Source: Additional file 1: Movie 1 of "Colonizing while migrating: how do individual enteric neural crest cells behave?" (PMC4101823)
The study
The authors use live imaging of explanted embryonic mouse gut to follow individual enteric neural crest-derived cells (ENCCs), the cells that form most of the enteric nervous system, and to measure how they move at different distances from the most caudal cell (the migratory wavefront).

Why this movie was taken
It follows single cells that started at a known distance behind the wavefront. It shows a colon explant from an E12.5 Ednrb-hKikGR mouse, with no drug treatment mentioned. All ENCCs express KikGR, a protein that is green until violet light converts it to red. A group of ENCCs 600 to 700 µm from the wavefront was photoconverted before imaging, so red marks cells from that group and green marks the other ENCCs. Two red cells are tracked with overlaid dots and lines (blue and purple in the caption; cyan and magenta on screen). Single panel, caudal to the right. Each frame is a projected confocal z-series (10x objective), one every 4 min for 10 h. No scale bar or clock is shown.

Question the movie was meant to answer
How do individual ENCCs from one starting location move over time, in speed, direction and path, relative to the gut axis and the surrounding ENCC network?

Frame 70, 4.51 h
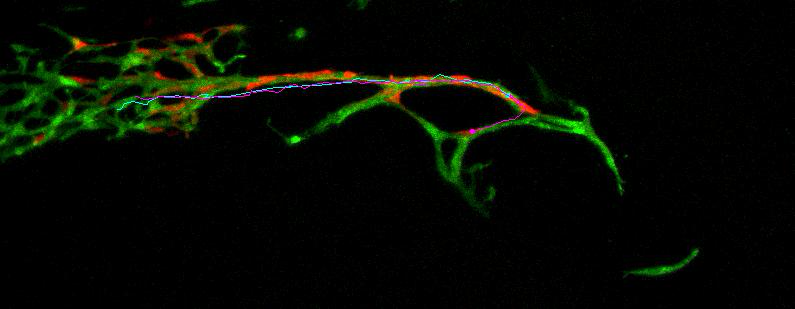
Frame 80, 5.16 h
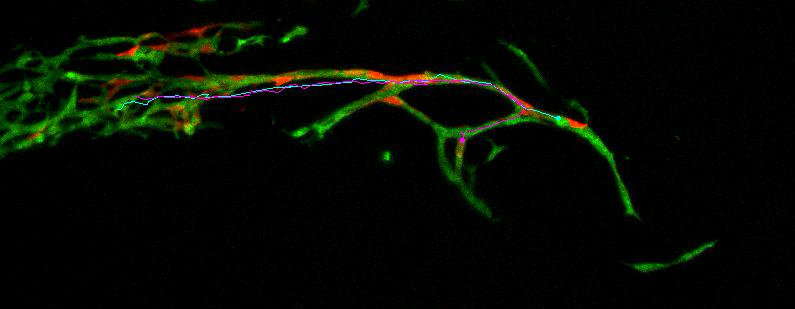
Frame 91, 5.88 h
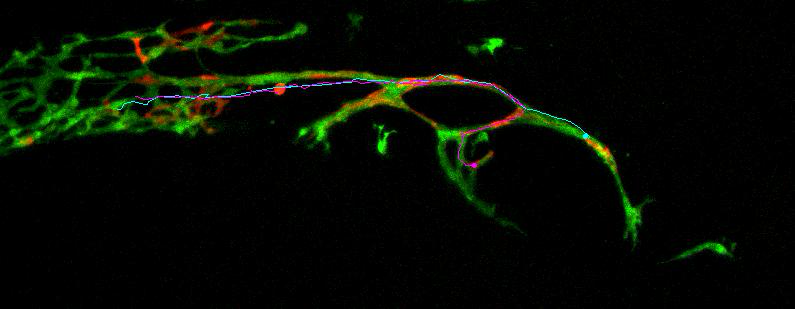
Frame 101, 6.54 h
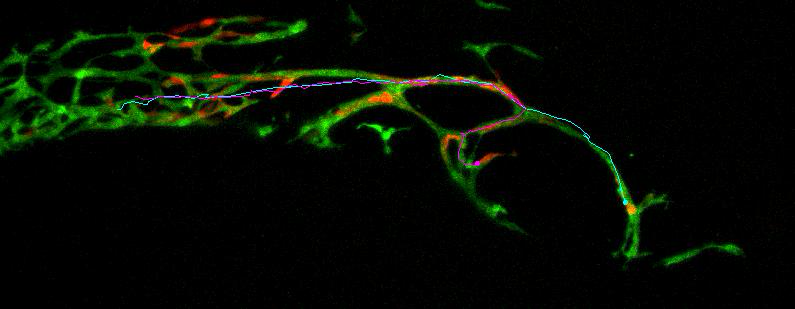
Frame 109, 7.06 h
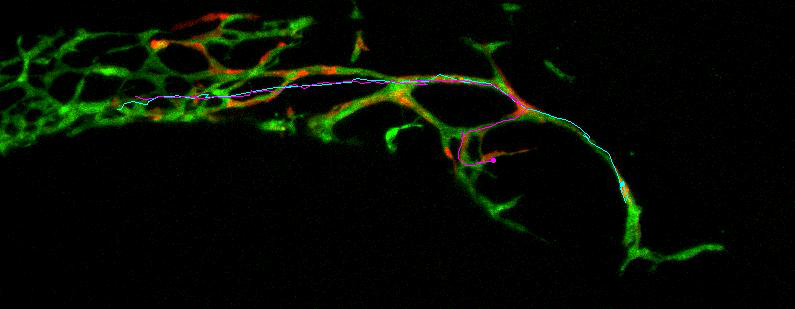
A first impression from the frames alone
A collapsed bridge leaves a hair-thin filament, and a new bridge with a converted ENCC forms along nearly the same line over an hour later. Seen: a broad link between the upper and main strands is present at about 4.84 h, and by about 5.10 h only a very thin filament spans the gap. That filament can be traced faintly at 5.42, 5.69, 5.95 and 6.27 h. At about 6.54 h an unconverted process descends beside or along it, and by 6.80-7.06 h converted signal fills a new bridge. Inference: retraction filaments may preserve a route so the network can reopen old links, a form of structural memory. The earlier note recorded only that an unconverted process came before the converted cell, not that a remnant of an older bridge may have come before both.

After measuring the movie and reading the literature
A thinned cell bridge is filled again
In one embryonic mouse gut, a bridge of nerve-precursor cells thinned to a hair-fine thread for about 80 minutes and cells then filled it again, but when the same bridge thinned a second time the thread was lost, so one of two threads in that gap was refilled.

Of two times that this cross-link thinned to a thread, it was refilled once and lost once; adding two threads in Movie 6, 2 of 4 were refilled. The tests that a 'structural memory' would need (depth in the stack, a neurite or membrane marker, cutting, and a count of all bridges with and without threads) were not run: most need data that are not supplied, and the count was not made.

What is seen is sound. The link is broad to about frame 77 (median 9 px) and falls to 1-3 px by frames 79-83. A thread stays for about 78 minutes: against seven shifted lines of the same width, the upper half is brighter than all of them in 18 of 20 frames and the lower half in 20 of 20. Against continuity, the lower end is not seen at frame 94, and Movie 2, a second export of the same explant, also loses it there and for two more time points amid compression blocks. A brief break is possible.

At frames 99-102 a mainly unconverted process comes down from the upper strand, with the thread running on from its tip. By frame 104 the link is again about 9 px wide and converted signal joins from both ends. The top end is unchanged; the bottom end has moved 2-9 px. One link that thinned and thickened is the simpler reading. Whether the thread is a neurite or a cell's own process is untested, and so is whether it caused the refilling.

The first reader's window stopped before the second round. The link thins again at frames 111-119, and this thread leaves the main strand around frame 126 and is lost. A green process that began near frame 107 at a site without visible thread becomes the lasting bridge by frames 134-142. It met the second thread on the way, so only its start counts as thread-free.

Elsewhere, Movie 6 shows a strand reduced to a red neurite and re-covered by a green cell, and a side branch that breaks and is not rebuilt. In Movie 4 a detached link leaves no visible thread.

The source paper does not describe this event in the parts read. It does report ENCCs using neurites as tracks and leaving them bare (Fig. 7), and proposes a neurite scaffold that maintains the network. Thin contacts that break and re-form are also known in crest chains. This is a real, well-seen instance of a known kind, and it supports no general rule.

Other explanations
The best explanation covers two owners that the movie cannot separate: (a) a neurite used as a track; (b) the long process of the re-entering cell itself, favoured by tip and thread being continuous in frames 100-102.
1. Coincidence, an exploratory process crossing at the same place (about 10%). For: exploratory processes are common, and the lower end was missing at frame 94. Against: thread visible ahead of the tip on the same line.
2. Passive retraction fibre kept as a route memory (about 5%). For: it appears as bodies leave. Against: bead and changing lower end suggest an active process; the second thread was not refilled.
3. Two structures at different depths overlaid by projection (about 5%). Cannot be excluded without the stack; ends near both strands argue against it.
4. Export or compression artefact: rejected for the thread (18-20 of 20 frames, and a separately exported movie); not excluded for the missing lower end.

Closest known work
Nearest, opened: PMC4101823 (source). Same: ENCCs use neurites as substrate, can leave them bare, and a neurite scaffold is proposed to maintain the network. Left as new: only the worked sequence of one cross-link emptied, refilled, thinned again and lost. PMC3367809 (opened, passages): cites filopodial contacts in crest chains that are sustained, broken and re-established; differs in being cranial/trunk chick chains and modelling. PMC8257581 (opened, passages): cells leave footprints that guide later paths on micropatterns; differs in being a substrate footprint in culture, not a visible process. PMC8222382: seen in search only, not opened.

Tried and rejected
Thread as noise: rejected, though frames 86 and 89 fail for the upper half. Thread as an export artefact of one movie: rejected (Movie 2). Red/green ratio to identify the owner: signal too faint and both channels present. Threads as a general precursor of bridges: not supported, because the neighbouring green process began at a site with no visible thread. That counterexample is weaker than in my first report: the process later touched the second thread, and the measured window ended at its starting site. Movie 4 shows a detached link without remnant and then fresh exploratory processes, but no completed bridge there. Movie-to-movie time matching is by eye; the best registration score was only 0.50.

